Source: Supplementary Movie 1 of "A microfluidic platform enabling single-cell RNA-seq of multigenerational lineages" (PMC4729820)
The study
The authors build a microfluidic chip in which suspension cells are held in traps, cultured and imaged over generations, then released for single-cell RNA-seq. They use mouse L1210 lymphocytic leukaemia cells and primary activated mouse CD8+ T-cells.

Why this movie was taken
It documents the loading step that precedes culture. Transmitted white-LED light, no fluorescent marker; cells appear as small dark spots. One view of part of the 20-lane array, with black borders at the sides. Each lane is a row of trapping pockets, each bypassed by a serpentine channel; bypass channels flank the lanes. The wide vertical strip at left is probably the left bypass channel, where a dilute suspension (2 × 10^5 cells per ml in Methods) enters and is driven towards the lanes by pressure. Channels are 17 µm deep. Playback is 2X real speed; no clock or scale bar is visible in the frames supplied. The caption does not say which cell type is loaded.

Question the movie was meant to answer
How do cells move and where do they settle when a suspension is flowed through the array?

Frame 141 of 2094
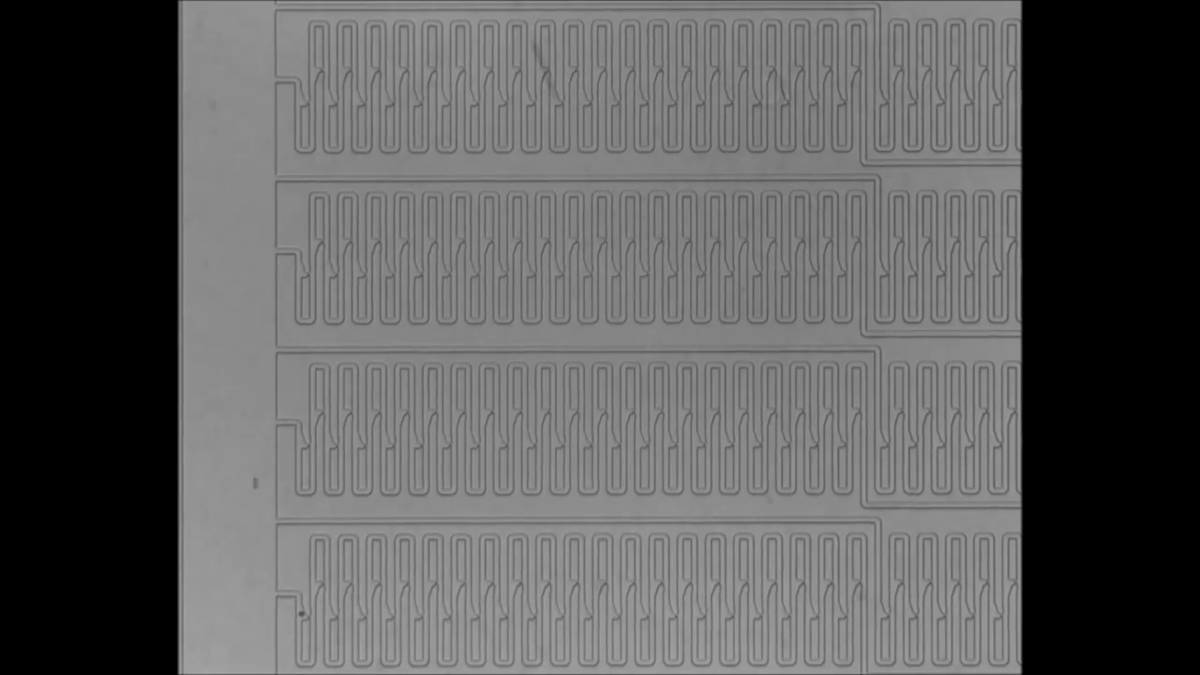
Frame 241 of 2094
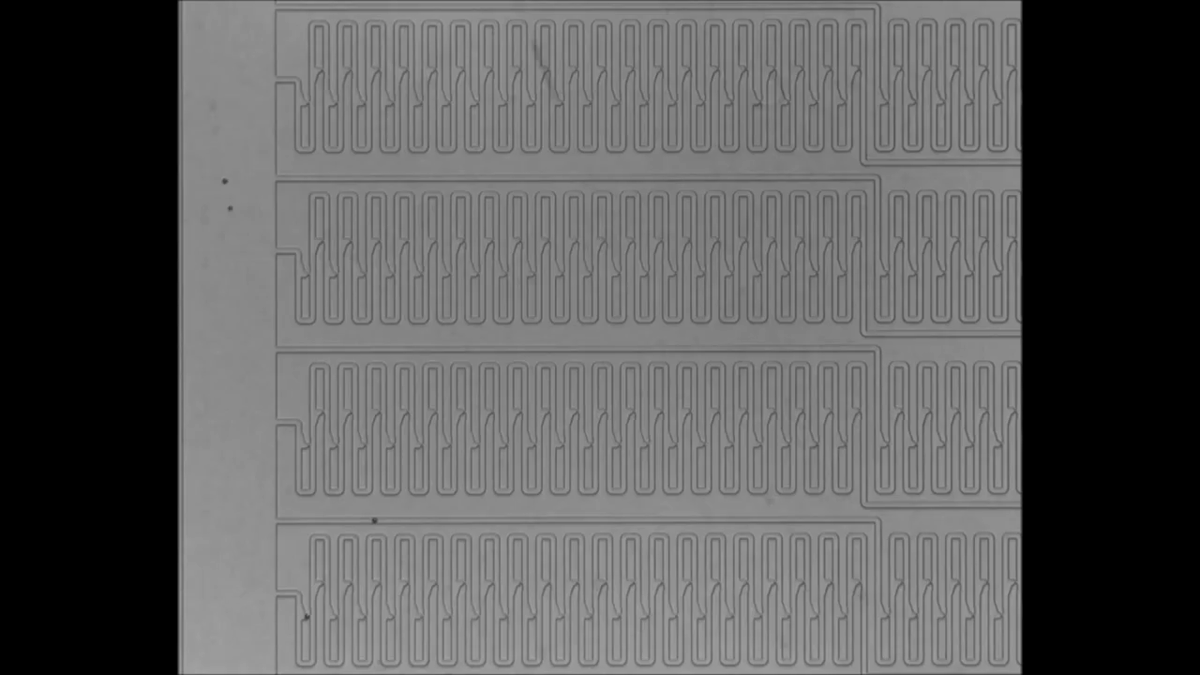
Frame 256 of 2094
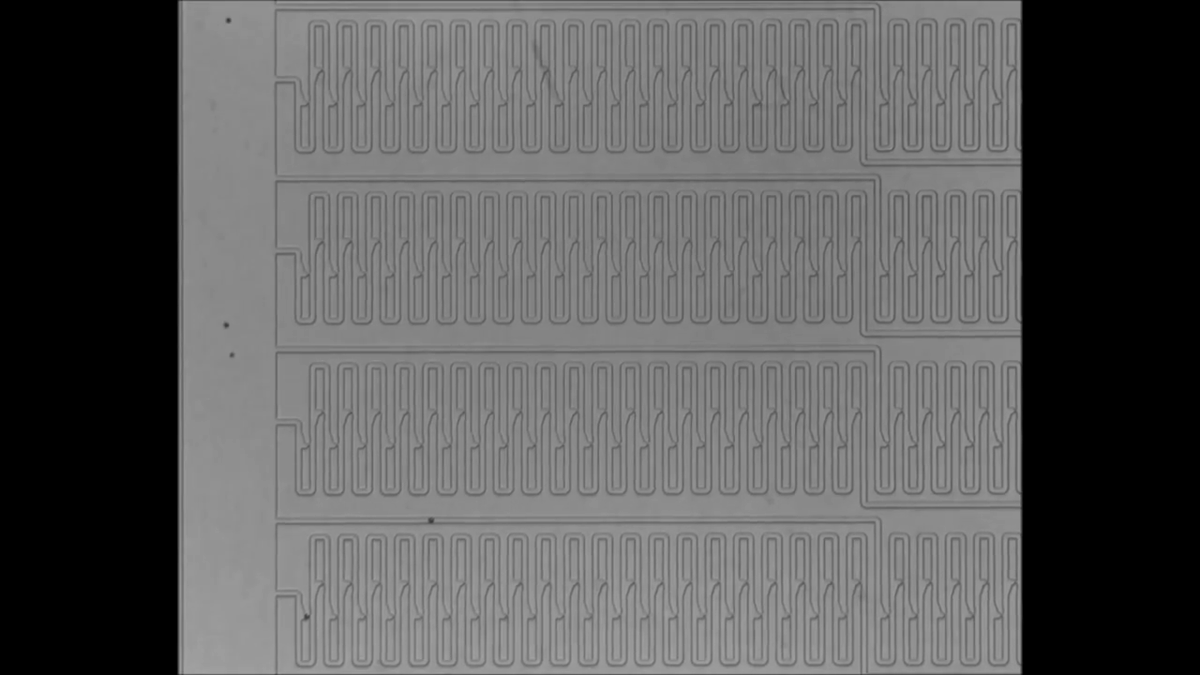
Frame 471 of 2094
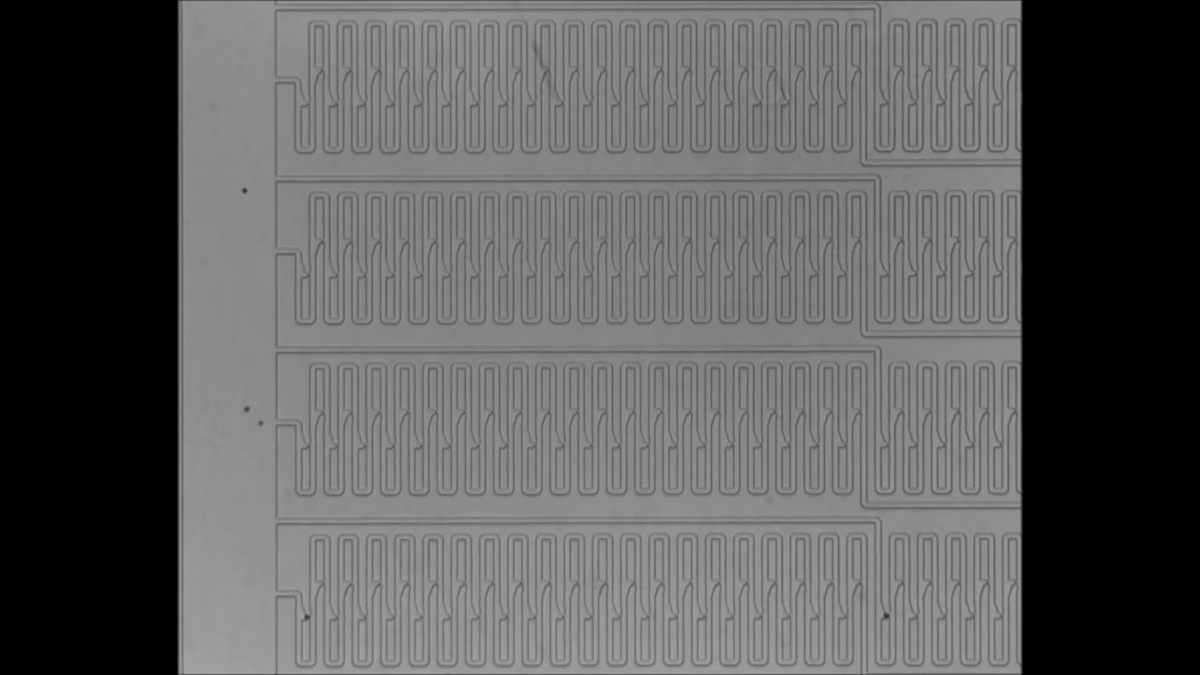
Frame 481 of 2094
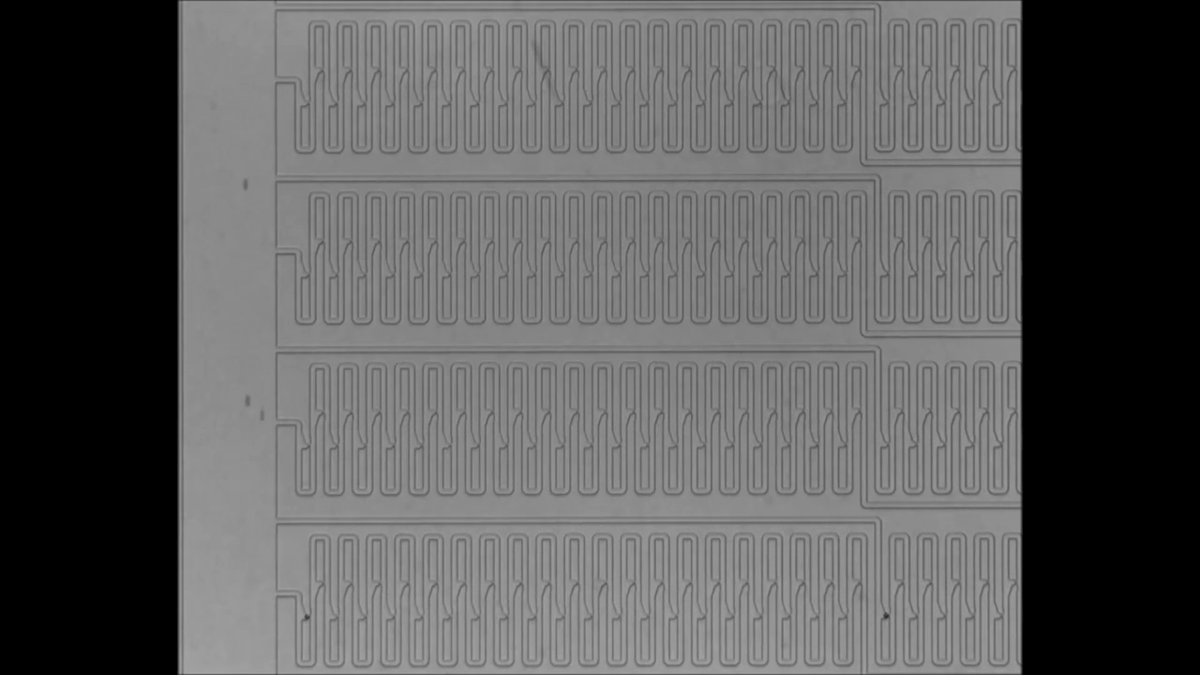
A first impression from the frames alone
Free cells converge along the channel and spread toward the lanes at the same exponential rate, as in an incompressible stretching flow. Rough readings from the contact sheets put the along-channel gap between the third cell and the pair's larger member at about 1.8 lane spacings at frame 256 and 1.06 at frame 598, despite every kick and swing between. Over the same interval the third cell moved from about 0.5 to 0.83 of the channel width, measured from the closed wall. Both changes correspond to about 0.0015 per frame, and the gap shrank at nearly that rate in each intermediate step. Inference: the lanes act as an almost uniform leak, so sideways speed grows with distance from the closed wall while axial spacing shrinks to match. Kicks change where a cell is along the channel but hardly change this slow stretching. The notes say fluid drains into the lanes; this gives it a simple law. From mid-channel a cell should need roughly 460 frames to reach the wall, and an unheld cell crossing this view in about 150 frames should be captured only if it starts in about the outermost fifth. That would explain why holding cells at an entrance matters so much.

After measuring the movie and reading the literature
Cells drift as in a leaky stretching flow
While the operator rocks cells along the supply channel, widely separated cells close up at a steady exponential rate and drift sideways at broadly similar but cell-dependent rates, as expected if water leaks through a row of openings in one wall.

To load one cell per lane, the operators rock cells along a wide supply channel until each slips into a lane mouth. The reader proposed that, under the rocking, cells close up along the channel and spread toward the lanes at one exponential rate.

What went against it comes first. Sideways rates differ between cells: only 2 of 10 tracks lie within 10% of the axial rate. In the reader's own window the second cell moved at 0.00176 per frame against 0.00147 for the third. The one close pair converged at 0.0034, twice the general rate, and I cannot explain it. The predicted 460 frames from mid-channel to the lanes was exceeded in 0 of 4 tracks; they took 286-394. Beads and pressures, which would test the cause, are unavailable, and no other movie shows this channel with free cells.

What survives is solid. The reader's gap fell from 1.78 to 1.06 lane spacings as an exponential of 0.00150 per frame with 0.4% scatter. Six of 7 pairs, all the distant ones, close at 0.00141-0.00165; they share cells and represent three episodes. Rocking moves both cells together (correlation 0.9995) and barely alters their gap. Sideways speed rises with distance from the closed wall: a linear law beats constant speed in 10 of 10 tracks, and again in 10 of 10 held-out halves.

This is what fluid leaking through one wall would do. The leak is through separate mouths, and a model with mouths at their observed positions reproduces an abrupt kink in one track and a wiggle in the third cell. Pooled over ten tracks, the true mouth position fits best (0.55 px against 0.66-1.77 px). Track by track it is best in only 4 of 10, and four prefer a shift near half a lane spacing. The model fits better than the plain law in 8 of 10 tracks but predicts held-out halves better in 6 of 10, and no single leak rate suits every cell. I put leakage at about 93% as the main cause and mouths at about 75% for the lateral departures; both are inferred.

The paper describes the drift and toggling in words and draws the ladder that implies a near-uniform leak, without rates. The nearest opened work treats leaking-wall flow theoretically. What is left as new is a measured rate and its use as a leak gauge: modest, and not cell biology.

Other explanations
1. Strictly uniform leak (reader's law). For: A's average equals the axial rate; linear law wins for B and C, and on 3 of 10 held-out halves. Against: 2 of 10 lateral rates within 10% of the axial rate; kink in track 0; acceleration near the wall. Good average, about 10% as the complete account.

2. Constant sideways drift (tilt, sedimentation). Worse than linear in 10 of 10 tracks and gives no axial contraction. Under 2%.

3. Effect of the kicks. Kicks are shared to 0.9995; gap change regresses on kick with slope -0.016 (A-B) and -0.033 (B-C). A small shear part remains possible, and may matter for B-C. Under 3% for long pairs.

4. Attraction or motility. Not needed for gaps of 130-650 px closing at one rate; under 1%. For B-C, shear from different sideways positions, the nearby mouth or hydrodynamic interaction were not separated.

5. Cell-specific factors (size, depth in the 17 um channel) behind the lateral scatter, instead of mouths. Not tested; about 15% as a major contributor.

6. Leak changing with time as lanes fill or pressures change. Lower fitted s in most later tracks is for it; unchanged pair closing rate (0.00153) is against a global change. Not resolved.

7. Tracking artefact. Walls fixed, A-B residual 0.4%. Under 1%.

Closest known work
Nearest: PMC6828769 (opened, passages), flow in a channel with leaking walls, citing Berman 1953 for uniform suction; leakage equals axial loss of flow (q=-dQ/dx), with a stagnation point when all fluid leaks. Same conservation principle; differs in being theory with two leaky walls, Jeffrey fluid, no cells and no discrete mouths.
PMC4729820 (source, opened): same drift in words and same ladder; no rates.
PMC10385109 (opened, passages): red cells partitioned among six side branches, flow shares from Kirchhoff's law, cell bias in the cross-section decisive. Same geometry class; measures fluxes, not stretching.
PMC8000871 (opened, passages): droplets held by feedback in extensional cross-slot flow. Same flow type; different geometry and purpose.
PMC4070438 (opened, passages): two channels joined by trapping sites; flow ratios and velocity, no lateral drift law in the passages read.
PMC8319492 (abstract only): stagnation-point flow for cell capture.
Left as new: only the measured rate in this device and the use of distant pairs as a leak gauge.

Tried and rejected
Strict equality of axial and lateral rates for all cells: rejected (2 of 10 within 10%). Constant lateral speed: rejected (10 of 10). Sink model with one fixed s: rejected as complete (errors up to 8.9 px). Opening-position test: positive pooled, mixed per track (4 of 10); the first scans in checks used coarse s grids and are superseded by a check. Linear fits with free offset gave intercepts from -12 to +30 px, so no zero-speed line is claimed. Reader's 460 frames from mid-channel: 0 of 4 tracks took that long (C 286, B 334, track 6 371, A 394 to last channel detection). Capture from the outermost fifth: arithmetic only, exp(-0.0015 x 150)=0.80; 2 of 2 passers (track 10; f1937-2061) that started inside that band left the view uncaptured, with no passer starting in the outermost fifth, so untested. No tracked cell came nearer than about 34 px to the closed wall. No per-second rates: frame clock unknown.

